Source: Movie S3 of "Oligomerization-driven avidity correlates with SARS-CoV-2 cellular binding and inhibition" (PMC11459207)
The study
The authors use mass photometry, a label-free method that images light scattered by single proteins, to study how purified spike trimers interact with ACE2 or antibodies, in solution and on supported lipid bilayers. No cells are filmed.

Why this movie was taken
It belongs to the bilayer experiments. Omicron spike is tethered by its 6×His tag to a fluid bilayer containing 1% NTA(Ni) lipid. Soluble ACE2 was added and incubated for 1 h before this recording; its concentration is not stated in the caption. Movie S2 shows tethered Omicron spike, with no added ACE2 mentioned. There is no dye: spots are individual diffusing particles, and the strength of their optical contrast reports mass. Greyscale runs from -0.03 to +0.03 after subtraction of a 600-frame median. One panel, 6.3 × 9.9 µm; scale bar 1 µm. 2700 frames at an effective 270 Hz (10 s), played at 30 Hz.

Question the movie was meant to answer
What are the contrast and mobility of the bilayer-tethered spike particles after incubation with ACE2?

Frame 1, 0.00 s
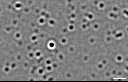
The viral half of SARS-CoV-2 attachment has been rebuilt here without cells or virus. Omicron spike is a trimer with three receptor-binding domains, each able to bind ACE2 when it swings up. On a virion, spikes are anchored in the envelope; here His tags hold them on nickel-bearing lipids, so they can drift and meet in a fluid membrane. ACE2 has had an hour to bind. In solution, mass photometry puts Omicron trimers at about 530 to 550 kDa and each bound ACE2 at roughly 85 kDa more [PMC13181760], so three bound monomers should raise a spike's contrast by about half, whereas joining of two spikes should at least double it and probably slow diffusion.

The membrane already carries a very mixed population: about eighty separate particles, a little over one per square micrometre, range from barely detectable to far heavier. Over a dozen reach the dark limit of the contrast scale at their centres, so their masses cannot be read from the core. One stands out by its strong diffraction ring and probably contains several trimers, although an aggregate or lipid vesicle could look similar. Faint particles may be single spikes, with or without ACE2, or smaller proteins. Elongated spots are probably neighbours too close to resolve, not necessarily bound. Median subtraction hides immobile material, so these particles probably move, but one frame cannot show mobility or prove ACE2 caused the heavy species.

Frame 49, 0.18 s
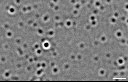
The spike tethers are now visibly fluid: the heaviest assembly, plainly not stuck, drifts about 0.4 µm in short, irregular steps, and a smaller heavy one near the membrane region's edge covers about 0.5 to 0.6 µm. Fainter particles rearrange faster, covering typically 0.2 to 0.25 µm in each 0.02 s, about twice the step of the heaviest. This fits Brownian motion in the bilayer, where drag depends mainly on how many His-tagged lipids anchor a particle rather than on its mass in water. Clustered trimers would probably have more anchors and move more slowly; the difference seen here goes that way, but 0.2 s of motion is too short to establish it.

The motion also brings spikes together repeatedly. One elongated spot separates into two particles within about 0.04 s and they move farther apart by 0.06 s, supporting close neighbours rather than a stable complex. Lighter particles come up against the largest assembly, but none demonstrably joins it, and its saturated core could hide a small gain. No ACE2 binding or spike clustering is seen as it happens.

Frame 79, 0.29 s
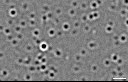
Encounters between tethered spikes keep ending in separation, so meeting in the bilayer does not by itself produce stable assemblies. Two moderately heavy particles near the far-upper edge appear to converge into one darker spot by about 0.25 s, then stand as two again by 0.27 s and remain close neighbours. Their contrasts probably added while they were too close to resolve. A brief weak contact is possible, but lasting cross-linking is not supported for this pair.

The largest assembly reverses direction repeatedly, stepping 0.1 to 0.25 µm every 0.02 s yet ending only about 0.2 µm from its start, as random diffusion predicts. These few steps give roughly 0.4 to 0.5 µm²/s, so even the heaviest species is quite fluid. A lighter particle repeatedly seen beside it, perhaps the same one, stays about half a micrometre away, much too far for a spike–ACE2 bond. The crowd below reshuffles without visibly consolidating.

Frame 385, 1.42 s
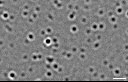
The tethered spikes keep mixing across the bilayer without progressively assembling. Particle density and the spread from faint to heavy stay broadly similar, as expected if the mixture was largely set during the earlier hour with ACE2, although one second could miss slow binding or release. Faint particles diffuse at about 0.7 µm²/s, so they swap places many times between these moments.

The largest assembly ranges up to about 1.1 µm from its start yet finishes only 0.5 µm away. Its steps give roughly 0.3 µm²/s, close to the earlier value and less than half that of the faint particles. Multiple lipid anchors could explain the slower motion. Lighter particles crowd around it without demonstrable capture; its ring looks weaker when neighbours overlap it, but its fitted contrast is unchanged, arguing against mass loss.

Below it, several spikes now form one irregular dark patch, so far only an unresolved encounter. Another heavy particle near the lower edge has been slipping in and out across that edge since about 1.1 s, so it drifted in rather than formed there.

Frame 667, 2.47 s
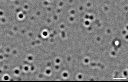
Tethered spikes keep exchanging neighbours, and the dark patch I left open below the largest assembly proves transient: it already resolves into separate particles by 1.44 s, and by 1.60 s that area holds only separate ones, so any contacts there were short-lived. A trio toward the far-upper edge at the end lies about 0.4 µm apart, tens of times a spike's size, so it is not one ACE2-bridged complex.

The largest assembly wanders irregularly, again giving 0.3 to 0.4 µm²/s. Its strong ring persists, in line with an unchanged mass. A lighter but still heavy particle that entered at the near edge gives about 0.25, so both move two to three times more slowly than the faint ones. That fits drag set by lipid anchors, of which heavy assemblies probably have more.

A new spot of inverted contrast appears at 2.46 s, absent 0.02 s earlier. It may be the negative imprint of a stuck particle that has just left, or something at another height above the membrane; so sudden an appearance favours the latter, and it is not evidence of ACE2 binding.

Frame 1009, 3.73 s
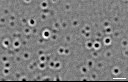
The tethered spikes stay fluid and still show no progressive clustering. The largest assembly makes excursions of 0.6 to 1 µm every 0.21 s, yet finishes only about 0.1 to 0.2 µm from where it began. Its shortest steps give roughly 0.35 µm²/s, as before; the larger excursions are ordinary scatter.

A second heavy particle comes within about 0.45 µm of it at 3.30 s, then stands over 1 µm away by 3.52 s, so the two did not join. Its own steps give about 0.4 µm²/s. The two heavy species therefore share one mobility, below the 0.7 or more of the faint particles.

Where the trio lay, a dark spot is repeatedly round, elongated and resolved from 2.57 to 3.11 s: its members stand apart at 2.80 to 2.87 s and again at 3.04 s, and two lie about half a micrometre apart from 3.13 s. Several particles thus meet in turn, each overlap lasting only hundredths of a second, which argues against rigid cross-linking.

The inverted spot jumps nearly 0.9 µm in 0.02 s and is gone by 2.50 s. That is several times farther than the tethered particles usually step, so an object passing above the membrane is likelier than a stuck particle's imprint.

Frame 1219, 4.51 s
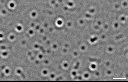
Tethered spikes continue to meet and part without building up larger assemblies, so whatever heavy species exist still look mostly set before recording. The largest assembly barely moves for 0.26 s, jumps about 1 µm within the next 0.13 s, and ends roughly 1.4 µm from its start. Such uneven steps are ordinary for diffusion and need not mean it was held and released; its shortest steps still give about 0.3 µm²/s.

Lighter particles line its flank at about half a micrometre around 3.99 s, and one lies that close after the jump, but by 4.25 s none is beside it. Its neighbours were therefore probably passing, not carried along.

On the opposite side of the field two particles close from over 1 µm apart and overlap as one elongated spot at 4.39 s. They stand apart again from 4.43 to 4.48 s, briefly in a row of three, and form a two-lobed spot at 4.50 s with the axis turned. The overlaps are successive encounters, so rigid cross-linking is not supported, though a weak contact remains possible. Faint, drawn-out spots elsewhere are probably unresolved or motion-blurred light particles, not spike chains.

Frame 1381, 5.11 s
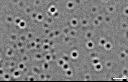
The bilayer still mixes without larger assemblies accumulating, and the doubtful pair from the last note looks like passing neighbours. Its two particles stand half a micrometre apart at 4.54 to 4.56 s. An elongated spot at 4.61 s is therefore a fresh overlap, and by 4.65 s it too has resolved into separate particles. That argues against stable cross-linking, though brief contact remains possible. The heavy particle left there keeps a steady contrast, about three times that of the common faint ones, through these encounters, so no lasting gain in mass is seen.

The largest assembly nets about 1.1 µm, mostly one way, with its shortest steps giving 0.3 µm²/s as before. A second heavy particle moves at the same rate but wanders with little net displacement, so bilayer flow is unlikely.

Lighter particles appear around that second particle from 4.91 s, on changing sides, about 0.4 µm away. Such spacings recur partly because closer spots blur together, so neither these neighbours nor the row of three at the end indicates ACE2-bridged spikes.

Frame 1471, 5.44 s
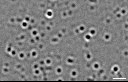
The bilayer still brings spike particles together without visibly consolidating them. The best candidate for a lasting pair, a heavy particle and lighter companion on the far side of the field from the scale bar, turns out not to be one fixed pair. At least two lighter particles take the companion's place: around 5.22 s the heavy particle and two of them stand in a row, one having closed in from 0.8 µm. They stay mostly 0.3 to 0.6 µm away, many times a spike's length, and change sides. Direct ACE2 bridging is therefore unlikely; chance proximity and replacement explain it.

Another strongly contrasting particle drifts in from the edge beside the scale bar and ends roughly 1 µm inward, so this heavy species arrived already formed. Its steps give about 0.4 µm²/s, against 0.3 for the largest assembly, close enough to share one mobility. A third heavy particle ends about half a micrometre from a neighbour, still separate. Several light particles crowd around a moderately heavy one at 5.39 s but have spread out by 5.44 s, without visible capture.

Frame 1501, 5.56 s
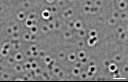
The bilayer keeps delivering spike particles to each other, and the best candidate for a lasting pair comes apart. The lighter companion is about 0.75 µm from its heavy partner by 5.46 s and roughly 1.2 µm away at 5.52 s, if the linking is right. This weakens stable bridging by ACE2 for that pair.

Elsewhere a moderately heavy particle travels about 1 µm in 0.12 s and forms a two-lobed spot with one of two neighbouring heavy particles. Its mostly inward path could be chance. The centres are still about 0.3 µm apart, so this is a near approach rather than demonstrated binding. Its steps give roughly 0.7 µm²/s, against 0.35 for the largest assembly and 0.25 for the heavy particle beside the scale bar. That is compatible with fewer lipid anchors on lighter particles, but six steps each cannot establish it.

A row of particles at the field's far edge near 5.50 s has broken up by the end, consistent with transient crowding.

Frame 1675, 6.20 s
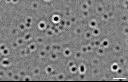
The bilayer continues to bring heavy spike particles together, and two end up too close to resolve. They approach more than once: half a micrometre apart at 5.93 s, nearly 1 µm at 5.96 s, 0.47 µm at 6.09 s and nearly 1 µm again at 6.13 s, before overlapping as one elongated spot at 6.20 s. Such repeated approach and retreat is what independent diffusion produces, so the final overlap is more likely another encounter than binding, though its persistence will help decide. The two-lobed encounter at the previous endpoint had resolved into separate particles by 5.59 s, arguing against stable cross-linking there.

Another heavy particle meets lighter ones on both sides and overlaps them from 5.66 to 5.81 s. Once clear of them its contrast is about what it was before, so no lasting capture is supported. It and the largest assembly drift roughly 1 µm the same way, but the heavy particle beside the scale bar barely changes position overall, arguing against uniform bilayer flow. These three give roughly 0.25 to 0.4 µm²/s, consistent with earlier estimates.

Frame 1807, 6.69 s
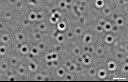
The bilayer again separates what it brought together, so the elongated spot left open in the last note was an encounter. Two particles are distinct there by 6.22 s and about 0.65 µm apart by 6.28 s, each with about the contrast it had before meeting. Stable cross-linking is excluded for that pair, although a contact of a few hundredths of a second remains possible.

The second heavy particle overlaps a lighter one at 6.28 s and has parted from it by 6.36 s, its contrast unchanged. It then drifts toward another and ends about 0.35 µm away, still resolved. The largest assembly's ring swells as neighbours crowd it around 6.36 s and later subsides, so ring strength alone is poor evidence of capture.

The largest assembly gives roughly 0.25 µm²/s, and the heavy particle beside the scale bar and the second heavy particle about 0.35, all within earlier scatter. Another strongly contrasting particle enters across the far edge, already heavy.

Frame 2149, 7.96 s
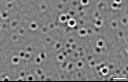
The bilayer still mixes without visible net clustering, but it leaves one new overlap. Near the largest assembly, a moderately heavy particle, about twice the contrast of the common faint ones, has a lighter neighbour about 0.45 µm away at 7.53 and 7.74 s, on opposite sides of it. It still appears as a separate round spot at 7.94 s and only at 7.96 s does one dark, elongated spot lie there. The overlap is thus newly formed rather than a lasting pair, and chance, brief contact and binding all remain possible.

A heavy particle closes to about 0.4 µm from the largest assembly at 6.89 s, moves to roughly 1.5 µm by 7.74 s and returns to 0.75 µm, this time with a lighter particle between them. Even the closest of these gaps exceeds ACE2's reach.

The largest assembly gives about 0.28 µm²/s and the heavy particle near the far edge 0.3, so both keep the same mobility. Inverted contrast flanks another particle at 7.31 s and is gone 0.02 s later, again favouring a passing object at another height over a stuck particle's imprint.

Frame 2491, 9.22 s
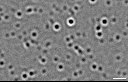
The bilayer again brings heavy spike particles close and then parts them, and the overlap left open at 7.96 s was a passing encounter. By 7.98 s the elongated spot is rounder, and it keeps the same moderate contrast afterwards, so no lasting mass was gained.

The largest assembly and a second heavy particle part to 1 µm and then draw together, staying mostly 0.35 to 0.7 µm apart from 8.37 to 8.61 s and closest at 8.54 s, almost at the optical limit. They stand 1.3 µm apart by 8.80 s. A contact between sampled moments is possible, but no lasting bond formed. Both give roughly 0.3 µm²/s. A third heavy particle wanders about 2 µm in from the far edge at a similar rate, so all three remain fluid.

That third particle ends beside two others. These two, each two to three times as contrasting as the common faint particles, remain within 0.8 µm of each other from 8.83 s to the end, overlapping and resolving repeatedly. That outlasts most encounters here. Unbound partners with these mobilities would typically separate by about a micrometre in that time, so a weak association cannot be excluded, but chance is enough. The late row of moderate particles mid-field has gaps near 0.45 µm, so crowding explains it better than an ACE2-linked chain.

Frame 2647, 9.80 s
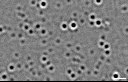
The bilayer disperses its heavy spike particles again. The trio from 9.22 s spreads to about 1 µm spacings by 9.32 s, so the pair that had lingered for 0.4 s comes apart, making stable bridging unlikely. Two mid-field neighbours overlap as one elongated spot near 9.31 s. From 9.33 to 9.70 s a round particle continues there with the contrast of the heavier neighbour alone, about twice that of the common faint particles, so its partner drifted off rather than joined.

The largest assembly and its heavy neighbour close to about 0.43 µm at 9.65 s, then separate to 0.7. Both give about 0.3 µm²/s, within earlier scatter. Another strongly contrasting particle is first seen cut by the far edge at about 9.37 s and then moves inward, so it drifted in already heavy rather than landing from solution.

The final row of heavy particles, about 0.45 µm apart, formed within 0.1 s and is probably crowding. Overall, these spike particles are heterogeneous yet fluid. Attributing the heavy species to ACE2 requires comparison with spike alone.

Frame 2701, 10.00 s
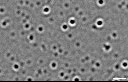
The bilayer ends the recording still mixing its spike particles, with two encounters unresolved. A heavy particle near the far edge and a companion overlap at 9.85 s, stand about 0.4 µm apart at 9.87 s, and overlap again as a two-lobed spot that turns rounder, with a stronger ring, at 10.00 s. That could be joining, but the first overlap parted, as earlier ones did, and no time remains to test persistence.

The row I attributed to crowding stays gathered longer than that reading implied: it overlaps, shows three separate particles again at 9.93 to 9.94 s, and finishes as one irregular spot. Repeated separation argues against rigid cross-linking, though weak association or partner exchange remains possible.

The largest assembly and its neighbour stay mostly 0.6 to 0.8 µm apart, too far for ACE2 bridging; the assembly's steps give roughly 0.2 µm²/s. The heavy particle beside the scale bar drifts out as another enters elsewhere, so exchange with surrounding membrane continues to renew this heterogeneous population.

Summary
His-tagged Omicron spike trimers, anchored to nickel-bearing lipids, diffuse in a fluid membrane where their receptor-binding domains can meet ACE2 and other spikes. Because ACE2 had an hour to bind, the movie shows an already mixed population rather than the start of binding. From 0.00 s particles range from barely detectable to one assembly with about five times the contrast of the commonest particles, probably several trimers, although an aggregate or vesicle could look similar.

Through 10 s about eighty particles at a time keep drifting, meeting and exchanging with surrounding membrane; their number and mean contrast stay steady. Followed encounters mostly resolve within hundredths of a second: the dark patch of 1.42 s by 1.44 s and the overlap at 6.20 s by 6.22 s. The longest-lived heavy pair, from 8.83 s, parts by 9.30 s. Heavy particles followed through overlaps keep their contrast, and no lasting joining was found. Two late overlaps remain undecided at 10.00 s.

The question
Contrast after ACE2 is broad, with two classes. The commonest particles match the single peak of Movie S2, spike with no added ACE2 mentioned, so they are probably single spikes, some carrying ACE2. A second class lies near twice that contrast, with a tail to about five times; values are estimated from the unclipped flanks of each spot, because many cores reach the -0.03 limit. Particles near or above twice the single-spike contrast number about 14 per frame here against 2 in Movie S2, and strongly ringed ones about 2 against almost none. Three ACE2 monomers, at roughly 85 kDa each [PMC13181760], would add only about half a trimer's mass, so the second class probably contains two spikes. The comparison supports ACE2-induced oligomers, although it rests on one recording each.

Mobility falls as contrast rises: about 0.7 µm²/s for single-spike contrasts, probably nearer 1 because fast particles are linked imperfectly, 0.5 to 0.55 near twice that contrast, and 0.3 to 0.35 for the heaviest. The largest assembly holds about 0.3 throughout. Movie S2's common particles also give about 0.7, so bound ACE2 does not measurably slow single spikes.

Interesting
1. Strongly ringed particles rise from about 1.3 to 3 per frame, while total number and moderately heavy particles show no sustained rise. The newly arrived heaviest particles that could be followed were all first seen at the field's edge, so lateral drift explains the rise better than assembly in view. Moderate confidence, given few particles. Count calibrated contrasts over minutes in a larger field, with and without ACE2.

2. Diffusion drops only about two- to threefold while contrast rises about fivefold. Dynamin on bilayers slows in inverse proportion to its subunit number [PMC8490153]; spike assemblies may slow less because not every trimer's tags reach the membrane. Moderate confidence in the trend, low in the cause. Plot diffusion against unclipped contrast at full frame rate, and vary NTA lipid or tag number.

3. Encounters rarely last, yet oligomers are abundant. Preformed assemblies may have few free binding sites, or bridging may be rare per encounter and complete within the hour. Moderate confidence in the separations, low in the cause. Measure pair dwell times against simulated chance overlaps, across ACE2 concentrations and with monomeric versus dimeric ACE2.

